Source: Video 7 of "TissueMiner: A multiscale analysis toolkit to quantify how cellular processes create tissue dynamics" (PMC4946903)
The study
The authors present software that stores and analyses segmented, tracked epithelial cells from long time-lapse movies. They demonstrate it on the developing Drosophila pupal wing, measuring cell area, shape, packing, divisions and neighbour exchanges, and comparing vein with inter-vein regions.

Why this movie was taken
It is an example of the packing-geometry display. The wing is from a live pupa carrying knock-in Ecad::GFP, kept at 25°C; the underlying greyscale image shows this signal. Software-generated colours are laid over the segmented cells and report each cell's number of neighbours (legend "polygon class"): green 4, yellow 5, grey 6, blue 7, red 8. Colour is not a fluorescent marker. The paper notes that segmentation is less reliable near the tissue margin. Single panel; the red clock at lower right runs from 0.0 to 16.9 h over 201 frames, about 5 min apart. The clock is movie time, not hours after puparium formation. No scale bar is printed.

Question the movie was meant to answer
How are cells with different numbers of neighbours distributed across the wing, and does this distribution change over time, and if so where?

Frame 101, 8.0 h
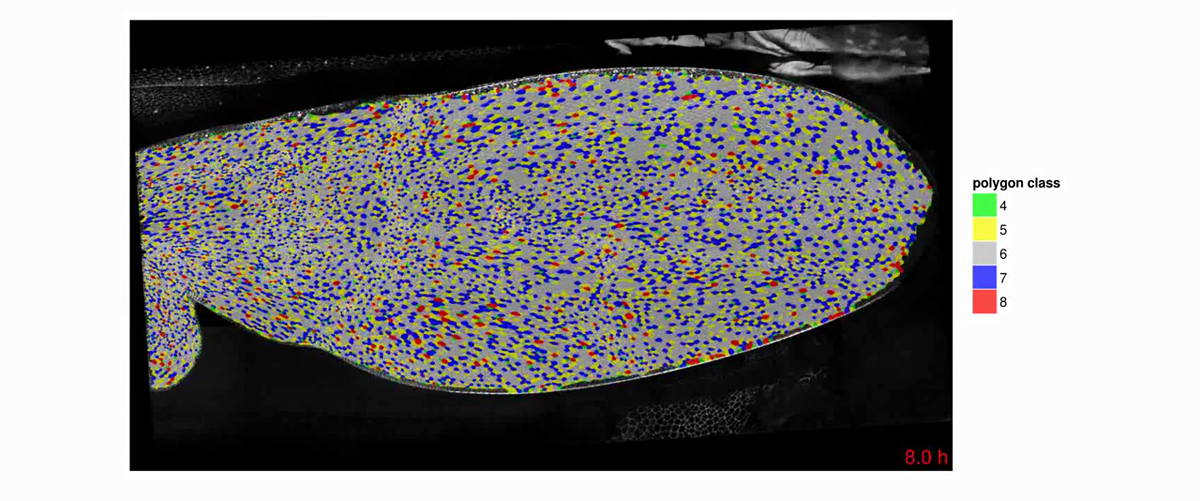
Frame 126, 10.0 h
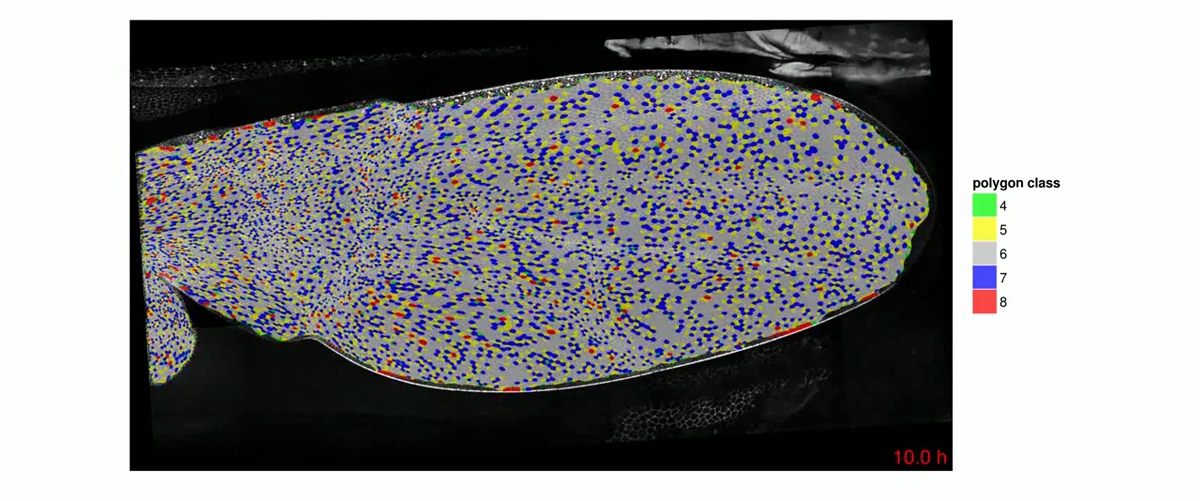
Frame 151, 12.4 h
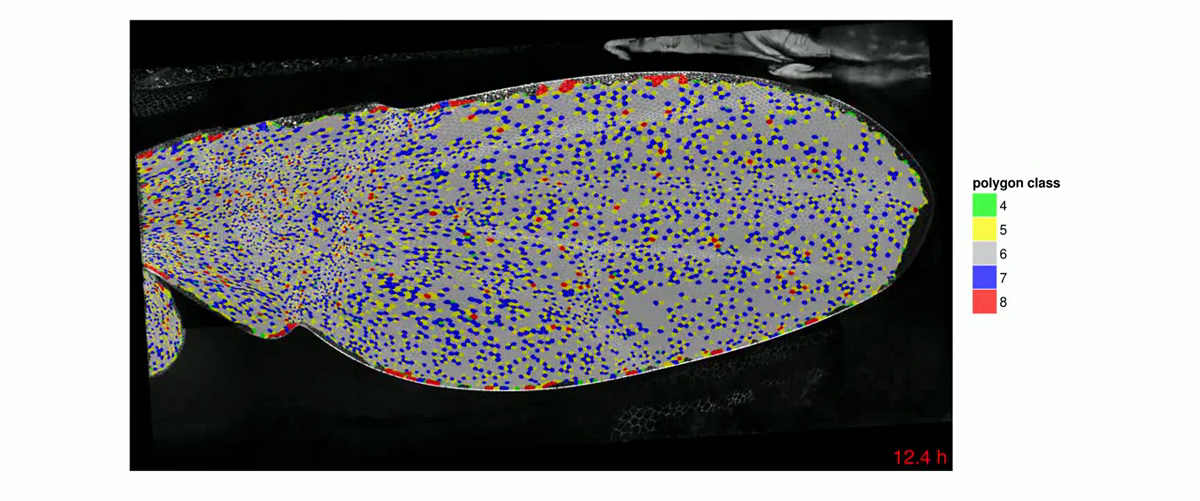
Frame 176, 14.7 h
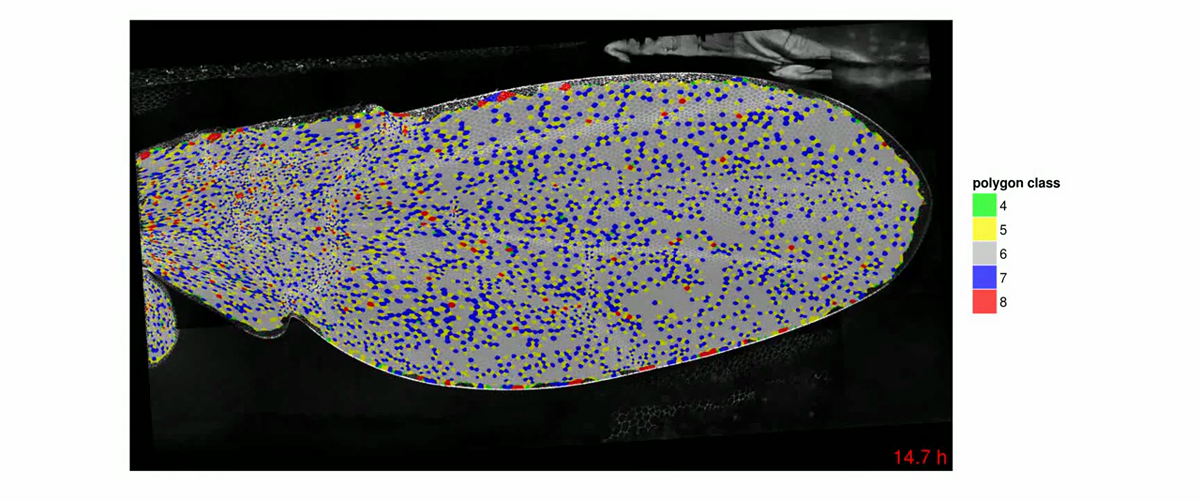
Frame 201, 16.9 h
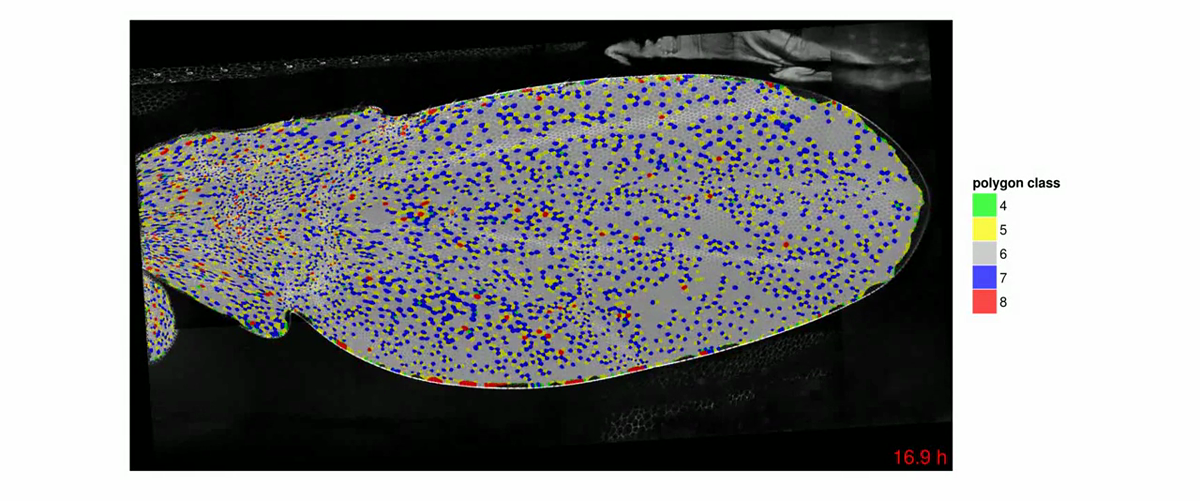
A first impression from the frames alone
A transverse band of very small cells links the posterior kink to the anterior bulge and seems to start before the kink sharpens. Seen: the posterior margin is only gently concave at about 8 h. Lines of very small cells fan from this site by about 8.6-9.6 h, and the margin sharpens into a kink from about 9.4 h. The band is increasingly distinct later, and an anterior bulge lies opposite. Inference: an apically constricting band may draw the boundary in and prepare a fold between hinge and blade. Alternatives are passive compression, or a tilted surface that makes cells look small in projection.

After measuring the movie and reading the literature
Small-cell band at wing's base precedes margin notch
In one developing fly wing, tissue along the known border between wing base and wing blade shrinks faster than its neighbours before the back edge notches there, but what causes the shrinkage, and whether it makes the notch, is untested.

What could not be tested comes first. There is one wing, and no myosin, depth or cutting data, so cause and mechanism stay open.

The first reader saw a line of very small cells where hinge meets blade and suggested that it starts before the posterior margin kinks there. The hinge is known to contract and pull on the blade (PMC4574473).

The line is real. The area-coloured movie of the same wing shows a low-area band from the posterior notch to a shallow anterior notch. I followed it back by optical flow, which returns 89-94% of points to the authors' lineage stripes back to frame 61, against 4-6% of non-stripe points.

The margin at that site turns 8-10 degrees until about 7 h, then bends steadily to 23 at 9.3 h and 94 at 16.9 h. Before that bend, from 4.7 to 7.2 h, tracked tissue in the band loses 25-28% of its area and loses more than its flank in 6 of 6 comparisons, two of them by only about 4 points. Colour-coded cell area is less decisive: the band is below both flanks in 1 of 3 segments at 6.4 h and 3 of 3 at 7.2 and 8.0 h, and at 2.4 h two segments are larger than one flank. So shrinkage precedes the sharp kink everywhere, but a distinct band of small cells before the first bend is shown only at the notch end. The band line was picked where cells end up smallest, which favours tissue that shrinks.

Several measurements go against an active, notch-making band. Shortening along the anterior-posterior axis between 8 and 12.4 h is matched by the distal flank, and is absent in the anterior segment. E-cadherin rises, but in relative terms no more than in flanks in 2 of 3 segments. Squeezing by whole-hinge contraction therefore explains the data at least as well. Band cells look round, which argues weakly against tilt; late folding near the notch remains possible. Divisions contribute early.

The paper pictures much of this: Figure 2A/A' draws its hinge/blade line along the band, and Figure 1E/E' tracks what appears to be this strip back to a far broader one. Figures 3 and 4 were not opened. I found no statement of the order of events in the passages read. What is left as new is a timing relation in one wing. The decisive test is depth-corrected area with myosin imaging, and cutting the band before about 7 h.

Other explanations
1. Passive compression or convergence by whole-hinge contraction (about 45%, now the leading mechanism). For: shared AP shortening and shared relative Ecad gain; hinge contraction is established (PMC4574473). Against: patch area falls more in the band in 6 of 6 comparisons, though local softness would give that too.
2. Tilt or a forming fold makes projected area small (about 12% as main cause, more likely late near the notch). For: dark streaks and a folded margin lobe late. Against: pure tilt should stretch cells along the band, yet band cells look round and coarse nematics stay short and along PD. Weak test: decoded elongation is coarse, the posterior-distal flank is as low as the band (0.04), the anterior band rises to 0.17-0.19 after 10 h, and tilt of PD-elongated cells could cancel to round. Depth is needed and unavailable.
3. Segmentation or display artefact (about 3%). The band crosses the interior, appears as a bright greyscale line and in colour-free patch area.
4. Divisions alone (about 5% for the decline after 8 h). They cannot shrink patch area, which falls too.

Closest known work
Nearest: PMC4946903 (source, opened): same wing; the band, the boundary line on it and its convergence are pictured. Left as new: only the order of band shrinkage and notch growth, in one wing.
PMC4574473, Etournay 2015 (opened by keyword passages; full text and its figures not read): hinge contraction, hinge-blade interface, laser severing there. Passages returned measure the blade, not interface cells or the notch.
PMC7617321, Trinidad 2024 (opened by keyword passages): hinge contraction onset 16-18 hAPF and myosin-II in the distal blade; passages do not cover the interface.
PMC6035286 (opened by keyword passages): wing elongation and myosin; passages returned say nothing on this boundary.
PMC5126554 and PMC6218478 (titles/abstracts only): larval-disc folds, another stage. PMC10843330 (abstract only): blade mechanics.

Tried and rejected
Withdrawn from my first hand-in: that the whole band was distinct by 4.7 h (only 1 of 3 segments), and that Ecad rises more strongly in the band than beside it (relative gain is equal in 2 of 3 segments). First colour-bar read-out hit the wrong column (corrected). Automatic ridge failed in the anterior third. Direct cell segmentation not attempted: hinge cells are about 3-5 px wide. Turning-angle peaks at x about 131 before 4.7 h belong to a more proximal cleft. Anterior notch angle too noisy to time. Elongation decoder has little resolution at low values. No offset control lines or error bars beyond the two flanks.

